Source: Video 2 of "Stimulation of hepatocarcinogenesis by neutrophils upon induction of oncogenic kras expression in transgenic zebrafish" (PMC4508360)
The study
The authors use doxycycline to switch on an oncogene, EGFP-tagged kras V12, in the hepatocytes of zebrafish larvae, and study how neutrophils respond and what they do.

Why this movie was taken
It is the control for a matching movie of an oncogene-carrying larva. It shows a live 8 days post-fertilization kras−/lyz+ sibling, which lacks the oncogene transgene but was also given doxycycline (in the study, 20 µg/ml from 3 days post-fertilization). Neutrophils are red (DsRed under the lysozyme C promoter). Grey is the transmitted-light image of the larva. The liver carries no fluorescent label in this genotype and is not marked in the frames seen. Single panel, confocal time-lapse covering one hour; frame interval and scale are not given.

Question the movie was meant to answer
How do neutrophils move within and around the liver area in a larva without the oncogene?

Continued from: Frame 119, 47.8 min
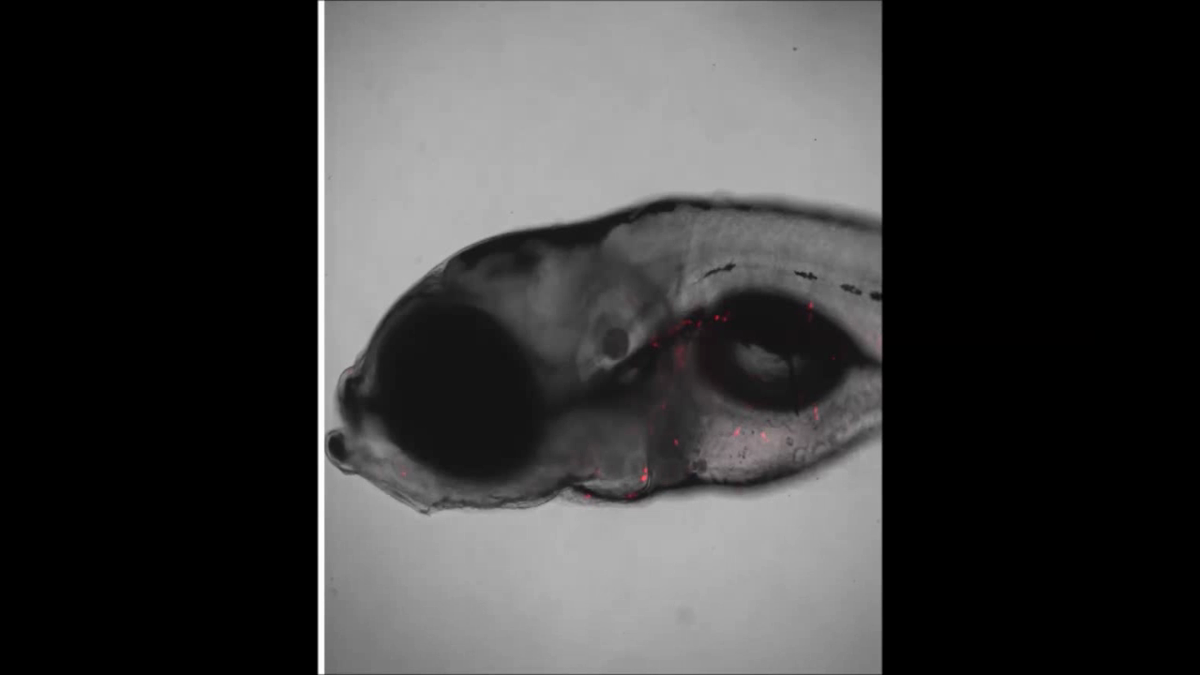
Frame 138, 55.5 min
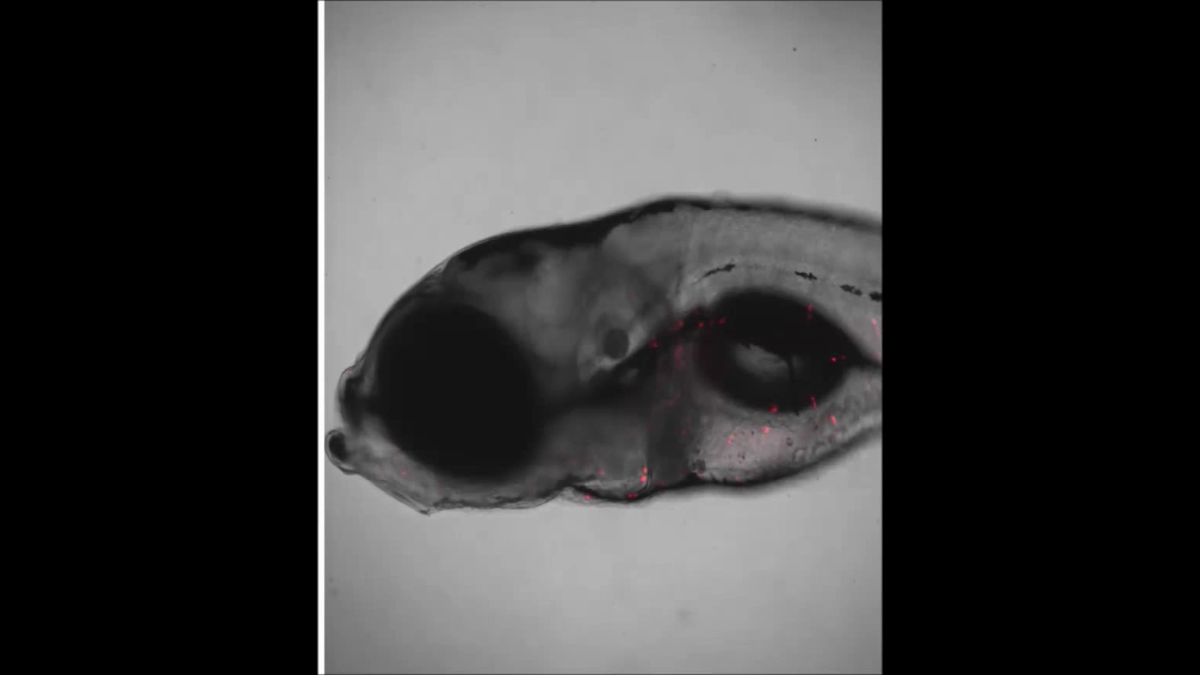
The neutrophils remain motile, but they reverse, separate and disappear rather than sharing a destination. The cell below the rear swim bladder slants in the tissue until about 52 min, then lies back against the wall by 53.1 min with its opposite end leading. Probably its old front collapsed and a new actin-rich front formed on the other side, so its earlier advance was not sustained. Another elongated neutrophil, faint in the tissue behind and below it from about 51.5 min, climbs toward the wall by 55.5 min.

Under the middle of the swim bladder, the cell that had crept forward and dimmed turns back: it moves about two cell lengths rearward between 50 and 54 min and rounds up, bright, at the site it left earlier. Above the rear of the swim bladder, a neutrophil that had kept its place for over half an hour stretches at about 54 min, and its signal shifts dorsally and forward, as in rapid crawling. Near the presumed head kidney the close pair opens up by 51.9 min, so any contact was brief. The front belly cell becomes dim and curved as its neighbour rounds up.

The last recent arrival in front of the belly extends rearward at 49 min and fades to a bare trace by about 52 min, probably going deeper. No accumulation forms in the probable liver area.

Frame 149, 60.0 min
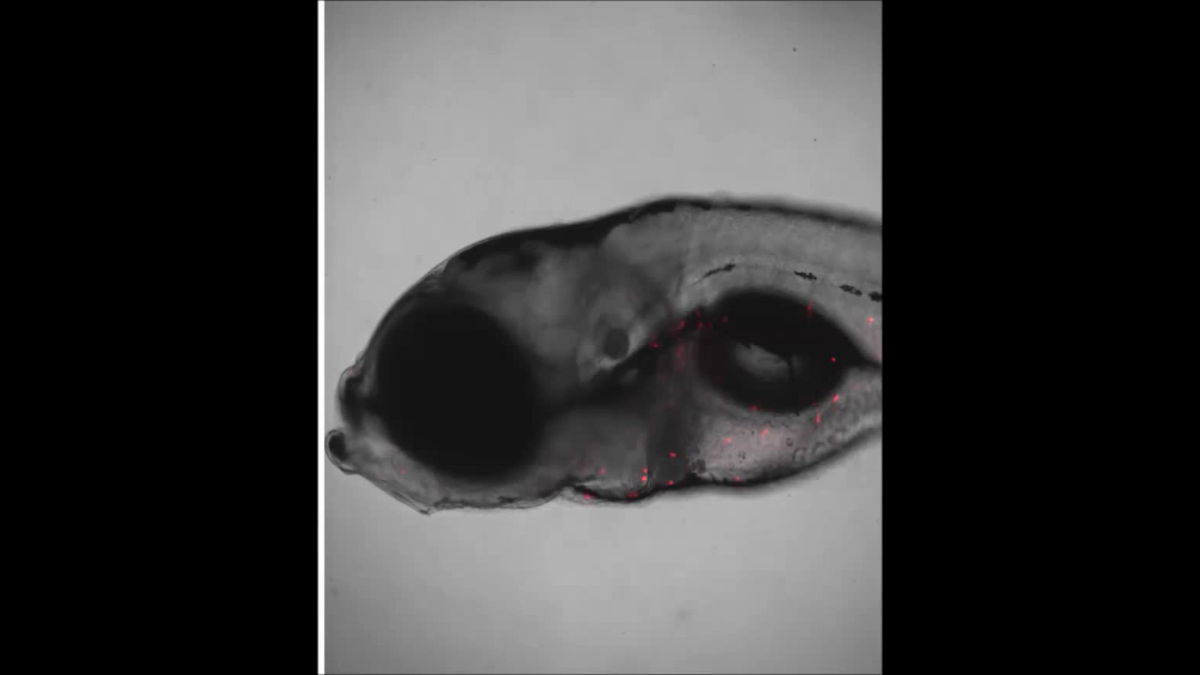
The neutrophils are still crawling in different directions as the hour ends, and cells come into view around the probable liver area without a build-up. Between the gills and the belly, a stretched neutrophil brightens from about 56 min, close to where the last one faded, so it may be that cell returning to focus. It moves ventrally along the front of the granular tissue by about two cell lengths, then turns forward by 60 min. Its gradual, curving path fits amoeboid crawling rather than free transport in blood. Below it, a faint cell brightens while shifting rearward by almost a cell length, perhaps the one that earlier slipped forward out of view.

At the rear of the swim bladder, the two elongated neutrophils come level with each other by 59.2 min and then pass, one descending from the wall and the other climbing to it, so they share no attractant direction. The cell under the middle of the bladder reverses once more, going forward along the wall by about two cell lengths.

In this larva, the baseline is independent surveying, with cells moving in and out of view; without a liver label, entry into the organ itself cannot be judged.

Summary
Neutrophils survey tissue as amoeboid cells, probably pushing out actin-rich fronts and contracting the rear with myosin; a lasting attractant would be expected to align their paths. In this oncogene-free larva, lyz-driven DsRed marks a sparse population near the presumed head kidney, around the swim bladder, behind the gills and in the belly. For the first 30 min or so most cells reshape in place, although one faint cell over the front of the swim bladder crawls forward between 3 and 6.5 min and then partly back. The cell at the rear lower edge of the swim bladder moves briefly by 4 min, then extends and retracts repeatedly, in differing directions (6–32 min), with little net travel. The belly cell stays compact until it stretches by 29.6 min. Movement increases later: the rear swim bladder cell shifts by 40 min, enters the tissue below by 48 min and returns to the wall by 53 min, while a cell under the middle of the bladder goes forward, back and forward again (36–60 min). From about 36 min, neutrophils come into and go out of view between the gills and belly, and one crawls a curved path there at 56–60 min. Directions remain independent to the end.

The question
The movie answers this partly. Around the probable liver area, neutrophils are few and mostly hold their places, with intermittent crawling in differing directions. Frames at 0, 14.2 and 24.3 min show the sparse, mostly stationary pattern; those from 36.5 to 60 min show cells appearing, crawling and dropping out of view in front of the belly. In the dark tissue there, which matches the position of the labelled liver in the matching oncogene larva, only about one to four spots are visible at a time. No stream or dense cluster forms. Movement within the liver cannot be judged, because the organ is unlabelled and cell depth is unclear; some appearances and losses are probably focus changes, and overall dimming may hide faint cells late on. At its start the matching larva shows about 20 spots in a wider area around its labelled liver, so the contrast is visible, but one larva of each kind, over one hour, gives only a baseline.

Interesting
First, the rear swim bladder neutrophil makes repeated failed protrusions before travelling, and both it and the cell under the bladder later retrace their paths. This could mean that adhesion, or the lack of a steady cue, limits migration. I am confident of the pattern, not the cause; faster imaging of labelled actin and myosin, with inhibitors, could test it.

Second, the neutrophils at the upper swim bladder and behind the gills (there perhaps two touching cells) keep their sites for the hour, though their shapes change. They may occupy retention niches or adhere to vessel walls. Persistence is clear, but the reason is not; a vessel reporter, photoconversion and longer tracking would help.

Third, more DsRed spots are visible in the belly below the swim bladder at 60 min than at 0 min (about six against two), while the number across the whole larva stays roughly steady. This could reflect slow redistribution, a response to gut microbes, mounting or light, or focus drift. I have low confidence that cell number rises; full-depth counts in several larvae, including germ-free and low-light groups, would separate these.

